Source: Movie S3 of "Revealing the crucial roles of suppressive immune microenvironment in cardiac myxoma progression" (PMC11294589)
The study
The authors profile the cells of cardiac myxomas, tumours of the heart, removed from patients, and test in culture how tumour cells and macrophages behave when they share a well.

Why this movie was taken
It is the mixed culture; two companion movies show myxoma cells alone and macrophages alone. Myxoma cells were obtained by digesting patient tumours, removing CD45+ cells and expanding the rest. Macrophages were made from the human THP-1 line with PMA (100 ng/ml, 48 h). The two were mixed 1:1, 4000 cells in total per well of a 96-well plate. The caption mentions no inhibitor. Images are greyscale, with no colour marker and no label saying which cell is which type. A single field, 1.75 x 1.29 mm, was taken in an Incucyte with a 10x objective, every 4 h for 72 h; the printed clock runs from 0d 0h 0m to 3d 0h 0m. Scale bar 400 µm.

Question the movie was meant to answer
How do the number, shape and arrangement of cells change over three days when myxoma cells and macrophages are cultured together?

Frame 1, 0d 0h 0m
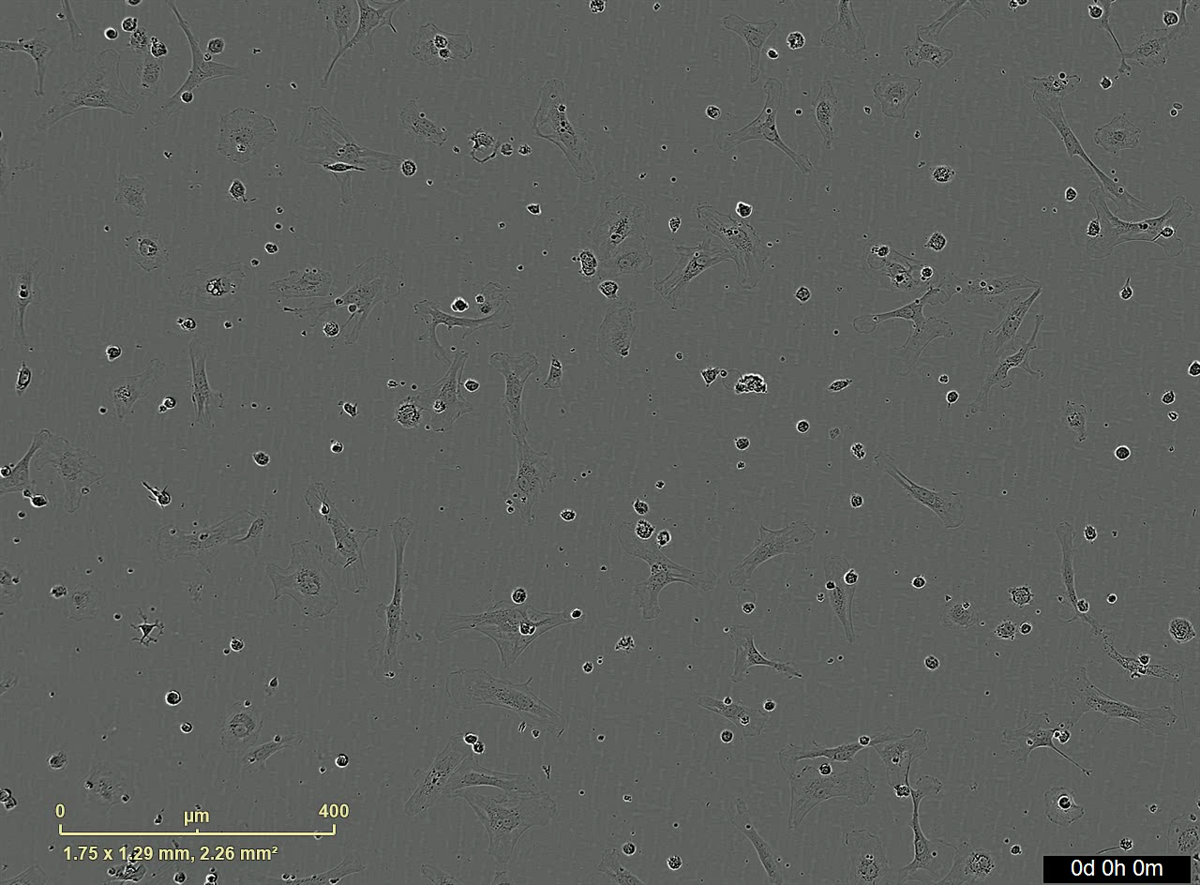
Two human cell types share this well, and the experiment asks how they change each other's number, shape and arrangement over three days. Myxoma cells are the CD45-depleted, expanded fraction of the tumour. In patients, myxoma tumour cells span mesenchymal-like and endothelial-like states and sit in a proteoglycan-rich matrix (PMC10844892); which state dominates after expansion is not reported here. PMA pushes THP-1 monocytes to become adherent macrophages that mostly stop dividing (PMC7347797), so later growth would more likely come from the myxoma cells. In other tumours, macrophages and tumour cells exchange cytokines and growth factors that alter survival, migration and proliferation; whether that happens here needs comparison with the single-culture movies.

At clock zero the culture is sparse and most of the substrate is bare. Many cells are already attached and flattened, so they had time to settle before imaging. The large, thin spindle and star-shaped cells, often 100 µm or longer with broad lamellae and tapering tails, are probably myxoma cells. The compact, refractile round cells, about 20 µm or less, are probably mostly macrophages, though dying or unattached tumour cells would look similar, and some flat, rounded cells could be either type. Several round cells lie on or against spread ones, which could be chance settling or early adhesion. The spread cells touch only locally and show no common alignment.

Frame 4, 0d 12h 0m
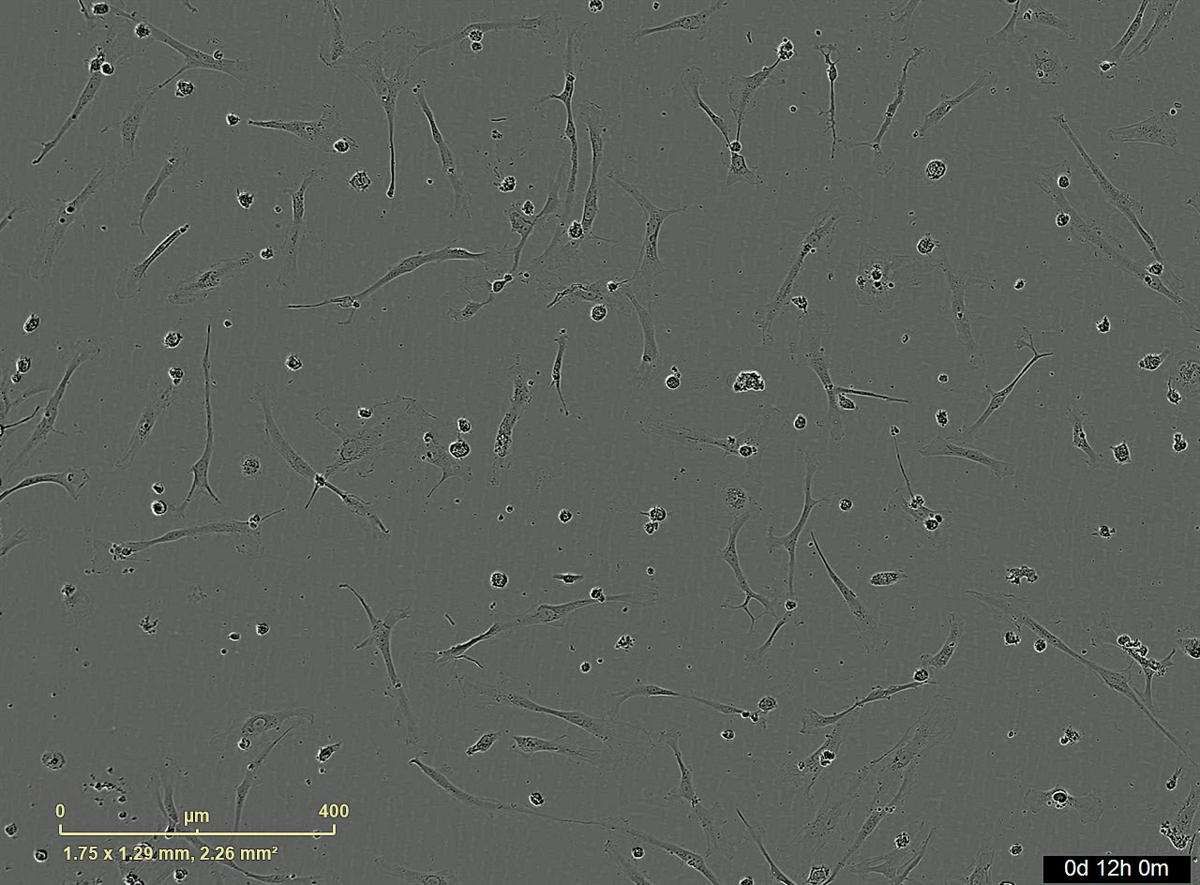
The presumed myxoma cells are polarising and starting to crawl. Many were broad and flat at the start, but within 4 h they narrow into spindles with long tails, and by 12 h some span 200 µm or more. They change position and outline from one time point to the next, while a lumpy cell clump in mid-field stays put, so this is real migration rather than stage drift. In mesenchymal cells generally, Rac-driven actin protrusion pushes the front while RhoA-myosin contraction pulls in the sides and rear; that probably operates here. In the companion movie, myxoma cells cultured alone also go from broad to spindle-shaped within 4 h, some over 200 µm long. The early shift therefore does not need macrophages, and recovery from plating is the simpler cause, although macrophages could still tune it.

Most round cells, probably largely macrophages, stay compact. Several sit on spindle bodies or tips, yet 4 h sampling cannot distinguish lasting adhesion from passing contact. Spread cells show no clear increase in number, so remodelling and movement come before any obvious growth.

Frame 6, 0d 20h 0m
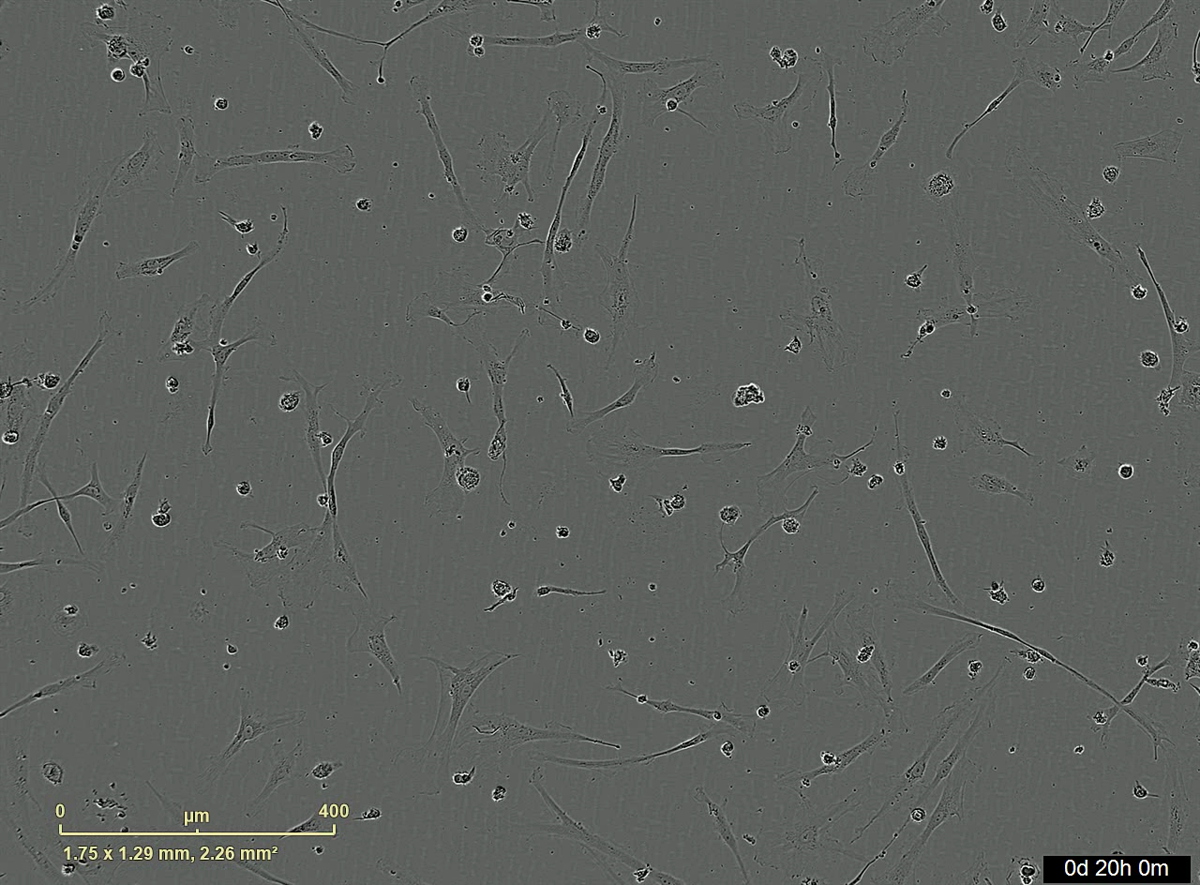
The presumed myxoma cells are still crawling and repeatedly remodelling, with no settled arrangement yet. Some spindles stretch while others re-broaden into star shapes, so the narrow form is reversible; protrusion, adhesion and rear contraction are probably cycling out of phase in neighbouring cells. On the right side of the well, one spindle lengthens from roughly 210 to 290 µm between 16 and 20 h, with a round cell near its upper tip at both times. Another round cell remains where two spindles converge from 12 to 20 h. These repeated sightings make adhesion more likely than my earlier note allowed, though they do not show signalling.

A few compact cells extend short spikes, which suggests living, adherent macrophages, but most stay round. Spread cells show no clear net increase, and no division is caught, although a brief mitosis could fall between samples. Small groups lie parallel locally; much substrate remains bare.

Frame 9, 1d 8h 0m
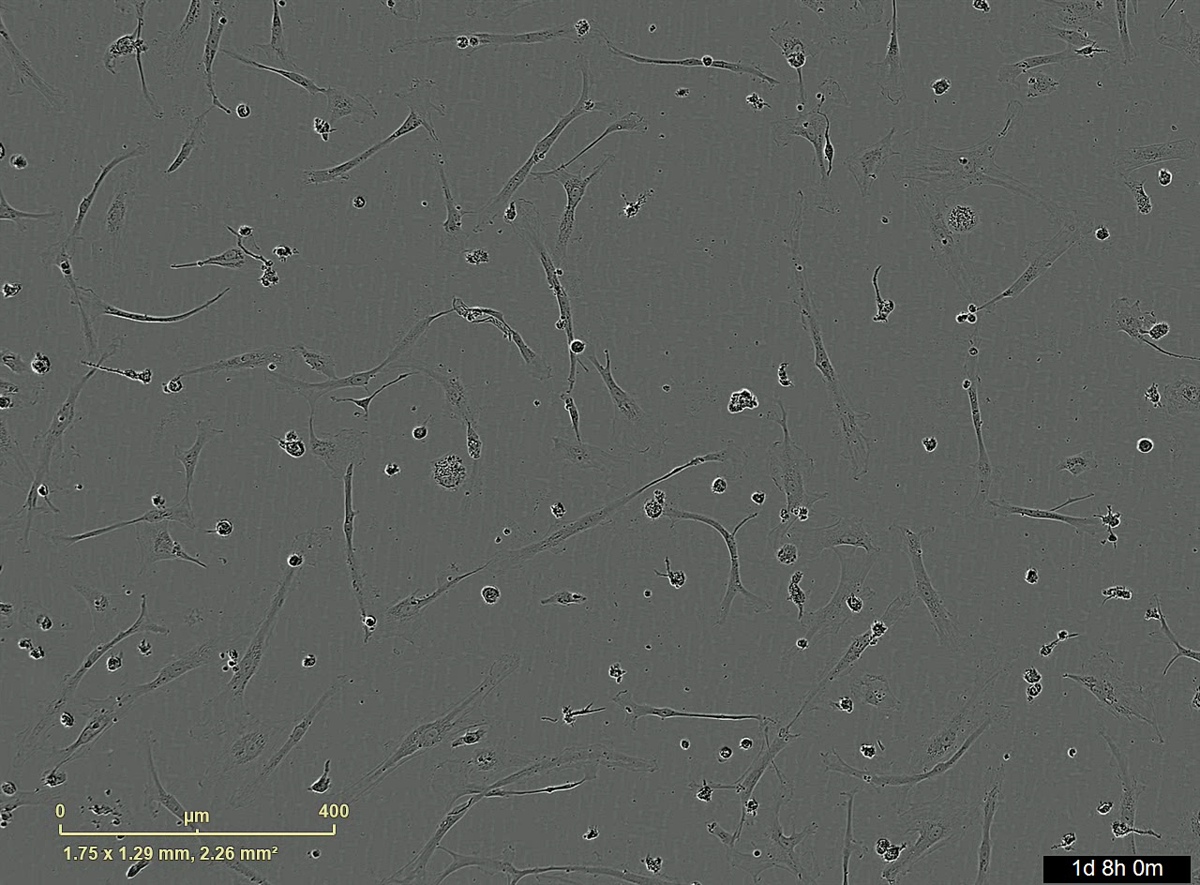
The presumed myxoma cells keep crawling and extending, making contacts that can be undone, so the culture is still a shifting population and not a network. Toward the left of the well, two spindles that converged at 20 h still cross at 24 h but have separated by 28 h. In mid-field, what is probably one cell stretches from about 200 to over 350 µm between 28 and 32 h, nearly meeting a neighbour end to end. Protrusion there has probably outrun rear release.

Association with round cells varies. Near the top edge, one spindle keeps two on its body and one at its tip from 20 to 32 h, suggesting stable adhesion, although shared immobility could look the same.

More compact cells now carry branched spikes, consistent with macrophages adhering and probing, though retracting, stressed cells could resemble them. One granular round cell widens from roughly 35 to 50 µm, perhaps by spreading or vacuolation; phagocytosis is only a guess. Spread-cell number shows no clear rise, and much substrate remains bare.

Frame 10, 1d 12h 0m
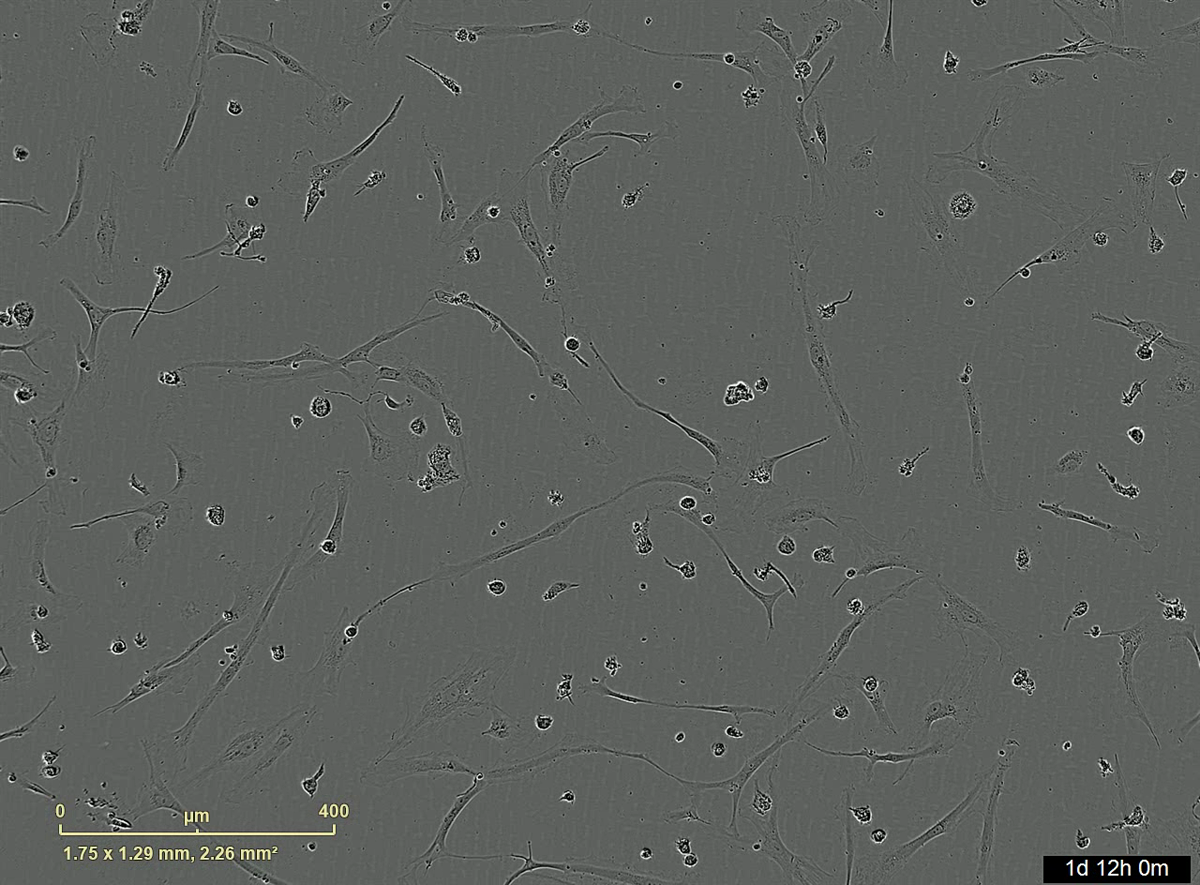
The presumed myxoma cells are lengthening into end-to-end chains in places while retracting in others, so links form and break within the same 4 h. In mid-field, the very long cell now reaches roughly 400 µm and appears to touch the neighbour it nearly met before. Along the bottom, separate spindles now look bridged into one chain. Contact guidance or traction between neighbours could favour this, although sparse cells probing at random would also meet.

Left of centre, a spindle of about 250 µm has probably shortened by half, leaving its tip-bound round cell close to where it was, now against another spindle. Such attachments can therefore change partners, whereas the top-edge spindle still carries all three of its round cells.

One spiky compact cell has probably moved about 100 µm and now crosses a tumour-cell process, which favours a living macrophage. The widened granular cell is now ragged with small refractile bodies beside it, making breakdown more plausible than spreading. Spread-cell number still shows no clear rise.

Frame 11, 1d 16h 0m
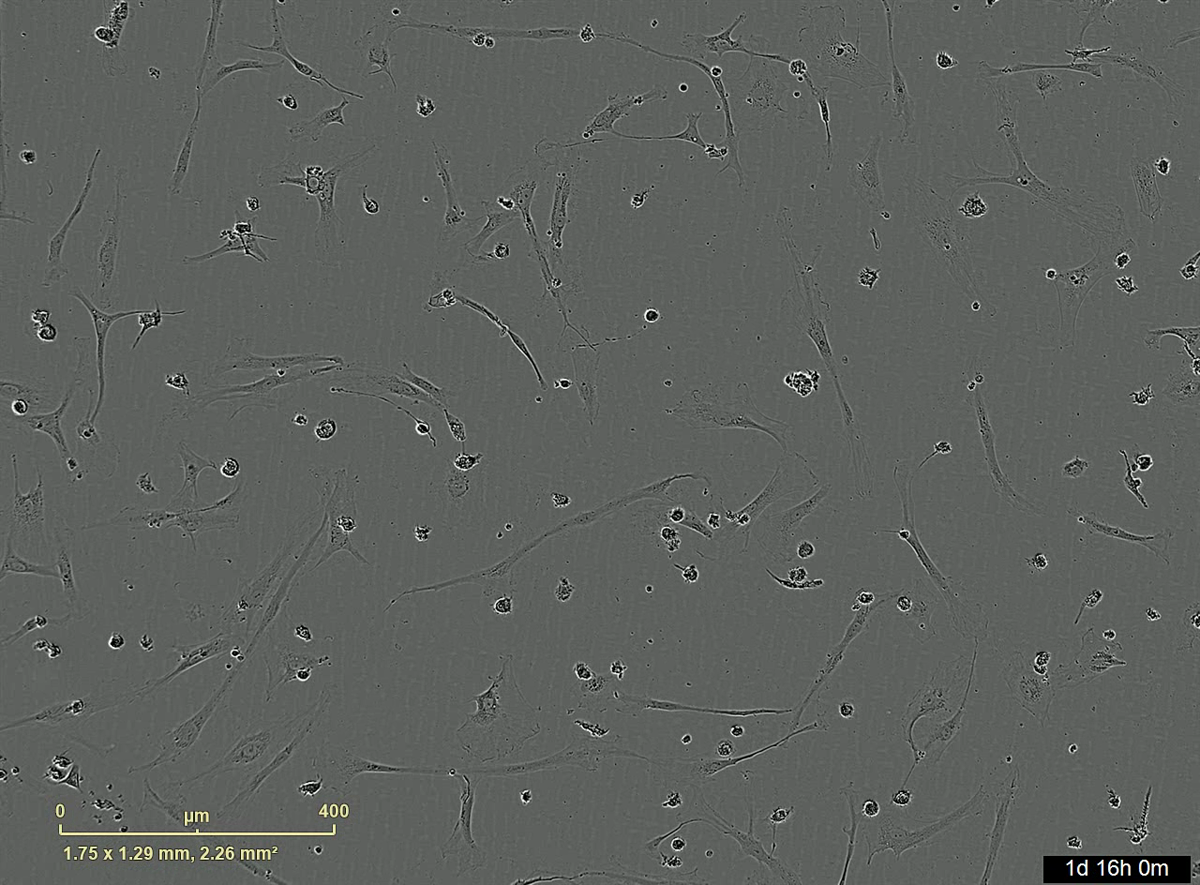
The presumed myxoma cells keep switching between spindle and broad shapes, so a slender outline here is a phase of crawling and not a committed state. In mid-field, a thin spindle of about 250 µm has probably shortened and opened into a fan, as if its rear released and a wide lamella spread. To its lower left, the chain has come apart: the very long cell's thin lower process now ends free, and a broad cell about 100 µm beyond it, with a round cell attached, is probably the former neighbour, let go and re-spread. The neighbour could instead have slid up along its partner, so this does not show contact guidance.

A round cell now lies about 120 µm from the spindle tip where one sat, with a beaded thread trailing back toward it. This could be a macrophage tether, a tumour-cell retraction fibre, or a beaded protrusion from a dying cell.

The lumpy clump has shifted about 90 µm, so it is loosely attached and no fixed reference; the top-edge spindle, still carrying three round cells, argues against stage drift. Spread-cell number shows no clear rise.

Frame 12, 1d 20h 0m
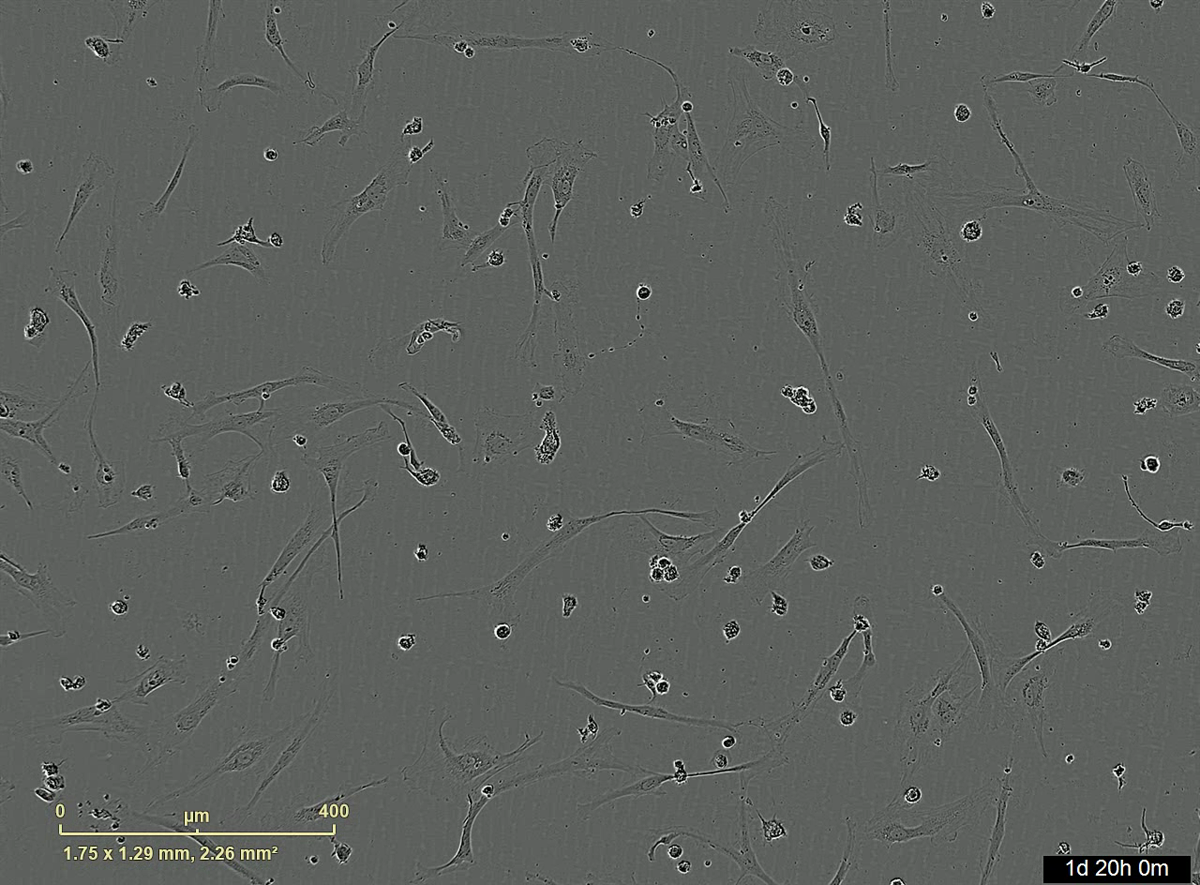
The presumed myxoma cells are still cycling between extension and retraction, now in opposite directions in near neighbours, which argues against a single signal setting every cell's shape. In mid-field, the fan-shaped cell has narrowed to a spindle of about 150 µm, so spreading was again a passing phase. Just below it, a cell of about 120 µm has probably stretched to about 300 µm, with a round cell on its body, and now reaches another spindle.

The beaded thread has lasted 4 h, and its round cell has moved about 50 µm after allowing for a small field shift. The thread now bends and ends at a flat cell, so it is probably a slack physical link. That does not settle its origin: dying THP-1 cells can make beaded protrusions (PMC4490561), and retraction fibres can bead too.

Left of mid-field, a refractile spindle of about 210 µm is gone. An arched granular body of about 80 µm lies near its former upper end, and a second, about 75 by 30 µm, near its lower end. Collapse of a stressed or dying cell is plausible for the arch, which keeps the granular look of that end; the second could be a separate vacuolated cell. The top-edge spindle keeps its three round cells, and spread-cell number shows no clear rise.

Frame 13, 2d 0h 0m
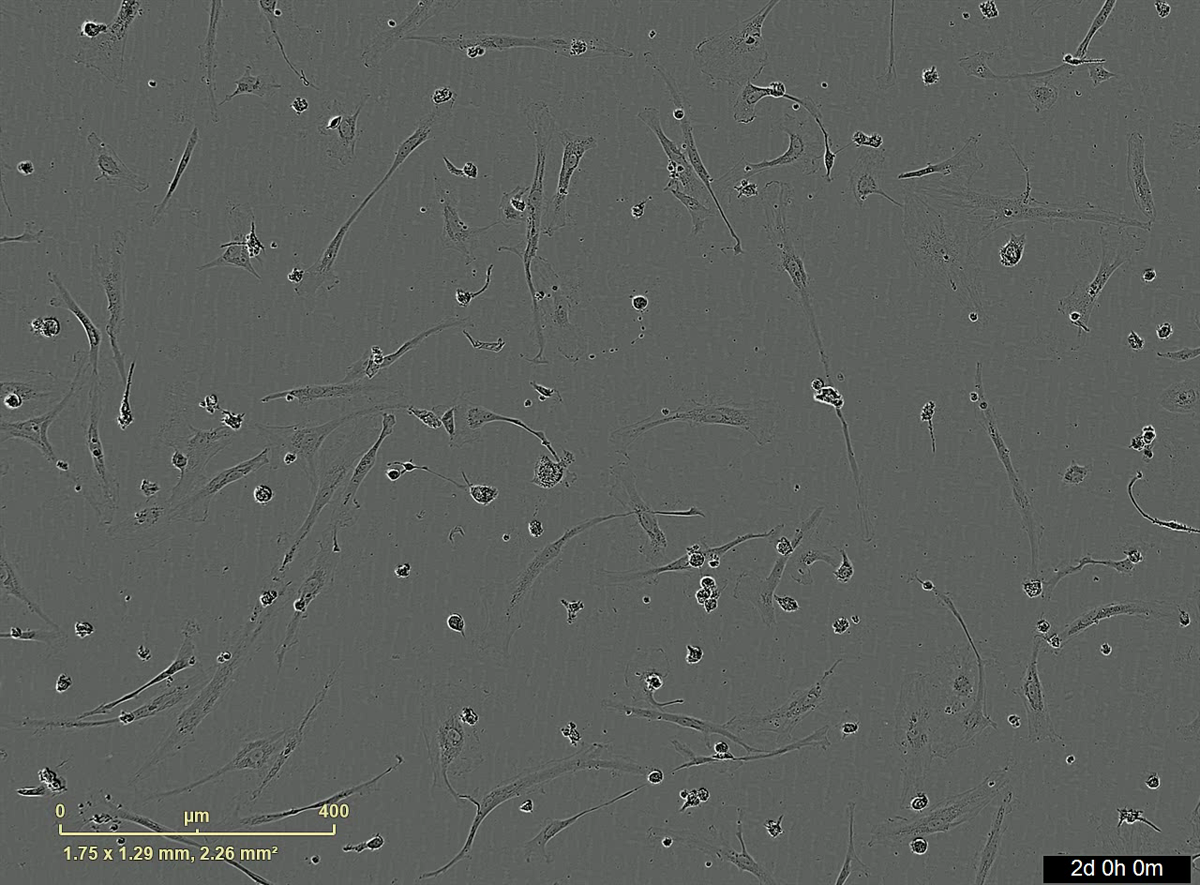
The clearest change is in the compact cells: several now put out long processes, as expected of adherent, probing macrophages. In the companion movie, macrophages alone have made similar processes by 1d 0h, so myxoma cells are not needed for this. Below mid-field, one in a small refractile group now shows a thin lamella and a curved process of about 50 µm, which favours a living cell, although some elongated ones could be retracting tumour cells.

The presumed myxoma cells keep crawling. In the upper left, a broad cell of about 180 µm has probably stretched to about 320 µm. In mid-field, a smaller cell now crosses the long process it had lain beside, so contact does not necessarily stop or turn these cells.

The lumpy clump now lies on a long spindle, through attachment or chance collision. The beaded thread is reduced to remnants along its old path while its round cell has barely moved, which argues against a durable tether. The arched granular body has left its site, by movement, collapse or detachment. The lower one has probably rounded to about 50 µm, and a neighbour's process touches it. The top-edge group persists, and spread-cell number shows no clear rise.

